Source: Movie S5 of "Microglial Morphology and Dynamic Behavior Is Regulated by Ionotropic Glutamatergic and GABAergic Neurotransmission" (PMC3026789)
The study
The authors film microglia, the resident immune cells of the nervous system, in living flat-mounted mouse retinas kept outside the body. They add drugs that mimic or block neurotransmitter and ATP signalling and measure the shape and movement of the cells' processes.

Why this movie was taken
It tests two agents given together: 1 mM ATP and 10 µM NBQX, a blocker of AMPA/kainate glutamate receptors. It shows one representative GFP-labelled microglial cell from a CX3CR1+/GFP mouse (3 to 8 weeks old), at 32°C. The signal appears dark on a white background; each frame is a projection of a confocal z-stack. Single panel. Printed labels mark the phases: "Baseline" (Ringer's solution), "NBQX + ATP" and "Wash" (Ringer's again). Frames are 10 s apart, 150 in all. The printed clock reads 0 sec in the first frame and 540 sec in the last; this does not fit 150 frames at 10 s, so the clock may restart between phases (unsure). No scale bar is visible in the frames seen.

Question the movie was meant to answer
Do the size, branching or process movement of the microglial cell change while both agents are present and after they are washed out, and if so how?

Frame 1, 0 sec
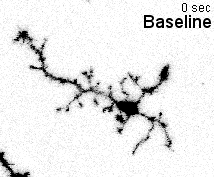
This microglial cell is in its resting, surveying form: GFP, expressed from the CX3CR1 locus, fills a compact soma from which several slender primary processes branch into the retina. One arm runs far from the soma and carries side branches, while shorter ones divide nearby. Several end in swollen or tufted tips, probably sites where the cell is extending, retracting or probing, though a single frame cannot show movement. The small isolated patches of GFP beside the arbor are probably parts of the same cell, joined by processes too thin to detect. Part of a neighbouring microglial cell enters at the edge of the field, with a clear gap between the two, in keeping with the separate territories known for resting microglia.

In living retina and brain, such processes continually remodel through actin turnover, sampling neurons, synapses and glia. Microglia sense extracellular ATP through P2 purinergic receptors, including P2Y12. NBQX blocks AMPA/kainate receptors, which carry much of the retina's fast excitatory signalling. Giving both together asks whether ATP can still alter the arbor when that signalling is blocked, as expected if ATP acts directly on microglia or downstream of glutamate. This ramified baseline in Ringer's is the reference for any growth, loss of branches or change in motility.

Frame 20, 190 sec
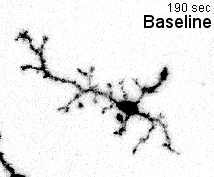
The microglial cell is surveying its territory: it rebuilds its fine branches within minutes while the soma and main arms hold their positions. Growth and withdrawal run side by side. A side branch on the long arm lengthens steadily away from its trunk, the twig near that arm's end gains a knobbed tip, and a descending process sends out a thin new extension late in the interval. Meanwhile, the two fine twigs that arched together above the soma separate after about 130 sec as their ends retract or thin below detection, and the small tuft beside the soma shrinks to a slender hook.

This confirms that at least some tips were actively probing. Local actin assembly and disassembly probably drive these changes, with each tip regulated largely independently. Because gains and losses roughly offset each other, the arbor keeps its overall reach. Drug effects must therefore be judged against this already motile baseline, as a shift in the balance or speed of remodelling.

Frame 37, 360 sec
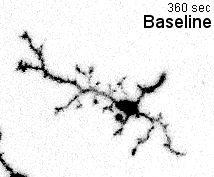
The microglial cell keeps surveying in Ringer's, shifting its activity among neighbouring tips while the soma and main arms stay put. The clearest exchange is at the far end of the long arm. The side branch that had been lengthening swells from about 250 sec and opens into a broad tuft, while the knobbed twig beside it withdraws to a short stub by about 280 sec and the terminal tuft shrinks. Neighbouring tips might compete for membrane and actin, but independent tip cycles would look the same.

Near the soma, a twig's stalk fades until its tip looks like a separate GFP patch, supporting the idea that isolated patches are joined by very thin processes. The thick process above the soma loses its bulbous end and becomes more even in width, perhaps as cytoplasm redistributes along it. One descending tip reaches slightly farther. Overall reach changes little, so this remains a stable but motile baseline.

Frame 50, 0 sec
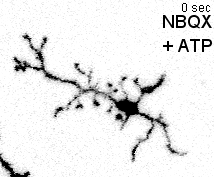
The microglial cell ends its Ringer's baseline still surveying, with growth and withdrawal side by side around a stationary soma. The stub near the end of the long arm regrows from about 380 sec into a branch with a knobbed tip, while the neighbouring tuft stays extended and divides into finger-like projections. Their joint growth weakens the idea that these tips compete and favours independent cycles of actin assembly and disassembly.

A side twig on the thick process above the soma lengthens and gains a knob by 450 sec, and a descending process reaches farther. The short process below the soma thins and shortens, and a twig on the long arm loses its knob. One isolated patch below that arm now shows a stalk, further evidence that such patches belong to this cell.

The clock restarts as NBQX + ATP begins. The arbor closely resembles its form at 470 sec, so this frame shows no drug response yet and serves as the starting point.

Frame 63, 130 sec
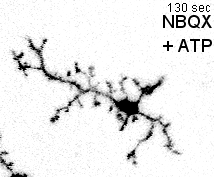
The microglial cell surveys at its baseline pace for about 80 sec of NBQX + ATP, then remodels its contours faster: the cell outline changed per unit of its length runs nearly half above baseline from about 90 sec. Several distant tips reorganise together between 110 and 130 sec. The tuft at the end of the long arm opens into thinner, spreading fingers, one descending tip broadens and divides, and the other loses part of its fine tail. The neighbouring cell puts out a hooked side twig from about 80 sec. Tissue drift is negligible here, so a shared signal is more likely, perhaps ATP reaching both cells and driving actin remodelling through P2 receptors.

The rounded, GFP-filled knob nested beside the soma, solid throughout baseline, begins to thin at about 60 sec and is a hollow, patchy ring by 130 sec. Its cytoplasm may be moving into finer protrusions. The short process below the soma withdraws until about 70 sec, then regrows thicker, while a new knobbed twig emerges beside it from about 90 sec. A side twig on a descending process appears and is gone by 110 sec. One patch below the long arm thins into a visible twig, again supporting its connection to this cell. Tip number and overall reach are little changed, so motility rises before any clear net growth.

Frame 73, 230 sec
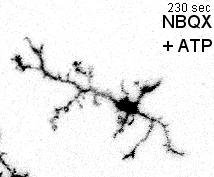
The microglial cell is still trading branches rather than clearly enlarging its arbor, but it keeps remodelling faster than at baseline: the burst eases between about 165 and 215 sec without falling back to baseline, then picks up again by 230 sec. Outgrowth and loss now fall in different places. The short process below the soma lengthens fairly steadily, and the descending branch of the long arm sends its tufted tip farther out. Above the soma, one side twig fades, a hooked twig straightens and shortens, and the thick process's side twig is reduced to an isolated patch. The rounded knob beside the soma breaks into a faint cluster of fine fragments and twigs.

The spreading fingers at the end of the long arm gather back into a compact club by about 180 sec. The neighbouring cell's hooked twig grows until about 180 sec, then shortens. Those particular shapes were transient, but the raised motility was not, which fits a sustained bath signal. In brain slices, local ATP sources attract processes through P2Y12 (PMC5783715); bath ATP probably offers little gradient, so the absence of a common direction does not exclude purinergic signalling. A patch above the long arm becomes linked to its neighbouring stalk, again confirming continuity.

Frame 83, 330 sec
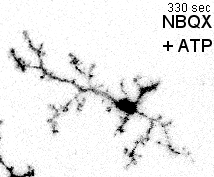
The microglial cell now shifts toward outgrowth: tips on widely separated branches advance away from the soma within the same 100 sec, and resolvable branch ends increase by about half while remodelling stays faster than baseline. Both ends of the long arm lengthen, with the compact club drawing out into a pointed finger, and the tuft above that arm reaches farther. Its descending branch forks, while the two descending processes beyond the soma extend past their former tips and sprout side twigs. A new knobbed twig emerges beside the soma by about 300 sec. The neighbouring cell starts a new outgrowth toward the gap between the cells from about 290 sec.

Losses are smaller and mostly near the soma, where short twigs and the last remnants of the rounded knob disappear and the short process stops lengthening. Several stalks also become thinner and more beaded, perhaps as cytoplasm and membrane move into growing tips, though a focus shift could contribute.

This multidirectional growth in both cells fits bath ATP activating P2 receptors throughout the arbor. It is the opposite of the response in the study's companion movie of NBQX alone, in which a cell loses nearly all its fine branches, so ATP can probably act without AMPA/kainate signalling. The timing alone cannot prove an ATP effect, so persistence and washout matter.

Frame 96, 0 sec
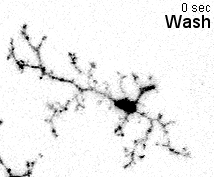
The microglial cell ends its NBQX + ATP exposure more finely branched, having kept most of its new reach and now adding side twigs along it; it shows about twice as many resolvable branch ends as at baseline, though some are beads on thin, broken-looking stalks. On the long arm, the side twig near the end lengthens into a clear fork by about 420 sec, while the neighbouring finger thins, extends and gains a small side tip. The thick process above the soma raises a new knobbed twig from about 350 sec as its own end shortens slightly, and the slender twig beside it branches. One descending process divides further, but the other loses its faintest tail and the knob beside the soma disappears, so turnover continues.

The neighbouring microglial cell enlarges its new outgrowth from the start of this interval into a tuft by about 350 sec, then draws it out into a thin process by about 400 sec. Growth in both cells strengthens the case for a shared bath signal, probably ATP acting through P2 receptors despite AMPA/kainate block, though spontaneous remodelling remains possible. The wash has only just begun, so this extended arbor is the starting point for testing reversal.

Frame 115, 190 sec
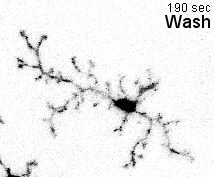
The microglial cell begins to give back some of the reach it gained under NBQX + ATP, and its remodelling slows: contour change per unit of outline returns to the baseline rate by about 90 to 190 sec of wash. The loss is clearest at the end of the long arm. Its finger starts to shorten within about 30 sec and is withdrawn by about 90 sec, leaving a compact tuft that shrinks to two short prongs by 190 sec. The longer limb of the nearby fork holds until about 70 sec, then drops back by 100 sec. The tuft above that arm narrows to a hook, the process below the soma thins, and the neighbouring cell loses its farthest visible patch by 160 sec.

Reversal of shape is only partial: the fork persists, the arm's trunk sprouts short side twigs within the first minute or so, and one descending process reaches slightly farther while the other loses side twigs. Falling ATP probably reduces P2-receptor drive for outgrowth while local actin turnover continues. The drug took about 80 sec to change motility, so the fork's retraction comes at a plausible delay for washout, but the finger's begins early enough to be ordinary tip turnover. NBQX also leaves with the ATP, so the cause is not isolated.

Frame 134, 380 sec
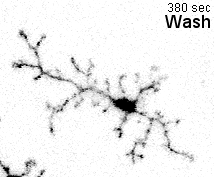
The microglial cell has stopped shrinking and is back to balanced surveying: gains and losses roughly cancel while the soma and main arms hold still. The trunk of the long arm loses most of its short side twigs by about 250 sec, so that sprouting was transient. The fork near its end stays about the same length throughout, while the two-pronged tip beside it remains short until 350 sec, then pushes outward by 380 sec.

The thick process above the soma thins and spreads into finer, fainter branches from about 220 sec, and the process below the soma extends a knobbed tip. One descending process withdraws its lowest tip late in the interval, whereas the neighbouring cell adds a twig from about 290 sec.

The early wash withdrawal therefore did not continue. Falling P2-receptor drive probably allowed partial retraction before actin turnover settled into a new balance, but residual ATP or simple persistence of established branches could also explain why some of the gained fine branching remains.

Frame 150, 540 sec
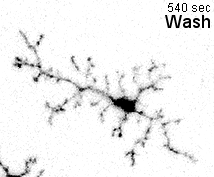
The microglial cell finishes the wash still surveying at about its baseline pace, with new fine twigs around the soma offsetting withdrawal farther out. The knob beside the soma becomes a stalked, drooping twig by about 460 sec. The process below the soma arches from about 410 sec, curls into a near-closed loop from about 490 to 520 sec, then reopens into two prongs. Faint patches above the thick process strengthen into a branched tuft, possibly tips refilling with cytoplasm or moving into focus.

The descending branch of the long arm loses its terminal knob by about 430 sec and then shortens, while its proximal stalk thins. The long limb of the fork also slims and loses its knob. One descending process beyond the soma creeps slightly farther.

The fine branching therefore does not revert to the sparser baseline within this wash, although motility has. Faster remodelling thus depends on the drug bath being present, while the branches it left behind are more lasting. Early withdrawal supports a partly reversible effect, probably through P2 receptors, but residual ATP, branch persistence or spontaneous drift could sustain the rest. One cell in which both drugs come and go together cannot assign the response to ATP alone.

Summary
Microglia survey the retina by rebuilding fine processes around a stable soma, probably through local actin turnover. In Ringer's (baseline, 0 to 480 sec), this cell extended and withdrew neighbouring tips with little change in overall reach. The response to NBQX + ATP came in two steps. From about 80 sec the cell remodelled its contours faster, distant tips reorganised at 110 to 130 sec, and a rounded knob beside the soma hollowed and dispersed; by 230 sec there was still no clear net growth. Between 230 and 330 sec, tips on separate branches advanced away from the soma, and side twigs accumulated until the wash. The neighbouring cell began a new outgrowth from about 290 sec, so a shared bath signal is plausible, probably ATP acting on P2 receptors. Early in the wash, the end of the long arm withdrew and motility fell back to the baseline rate. By 380 sec gains and losses roughly balanced. At 540 sec the cell remained more finely branched than at first baseline, with thinner processes and a newly divided process above the soma.

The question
Yes for this cell; the cause is less certain. Reach and fine branching increased during NBQX + ATP, mainly after 230 sec, and resolvable branch ends about doubled by wash 0 sec (part of that is beading of thin stalks). Process motility, as contour change per unit of outline, rose nearly 50% at about 90 to 160 sec, stayed about 30% above baseline in the later drug phase, and returned to baseline by wash 90 to 190 sec. Washout reversed shape only partly: the long arm had withdrawn, but fine branching persisted at 540 sec. Companion movies help separate the drugs. NBQX alone stripped a cell of fine branches and slowed it to less than half its baseline motility; ATP alone made a cell branch profusely and move faster from about 70 sec; a cell already simplified by NBQX branched and sped up again when ATP was added. ATP probably drives the change here, acting on microglia or downstream of glutamate, in line with slice recordings that found no direct microglial current to glutamate or AMPA (reviewed in PMC3630369). Each condition is one representative cell, and no P2 receptor was blocked.

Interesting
1. Bulky parts become fine ones: the thick, bulb-ended process above the soma becomes slender and branched, starting during baseline and continuing through the wash, and the rounded knob beside the soma disperses under the drugs. The cell might redistribute membrane and cytoplasm into fine twigs. The shape changes are clear; the transfer is a guess. A membrane label with volume measurement could test it.

2. Motility rises after about 80 sec of drug, but net outgrowth becomes clear only after about four minutes. The first delay could be bath exchange, since companion cells respond to ATP after about 50 to 70 sec. The second could reflect slow growth, or conversion to adenosine, because microglia lacking the ATP-degrading enzymes CD39 or CD73 do not ramify in response to ATP in culture (PMC5380357), or a signal from Müller glia or neurons. Confidence is low, with one cell. Dye arrival, an ATP sensor, non-hydrolysable ATP and P2 or adenosine receptor blockers would separate these.

3. The process below the soma curls into a near-closed loop at wash 490 to 520 sec, then reopens. It may be wrapping around a target or attempting engulfment, although the projection could make crossing twigs look like a loop. The loop is moderately certain, its function very uncertain. Labelling synapses or debris and examining single z-planes would test it.

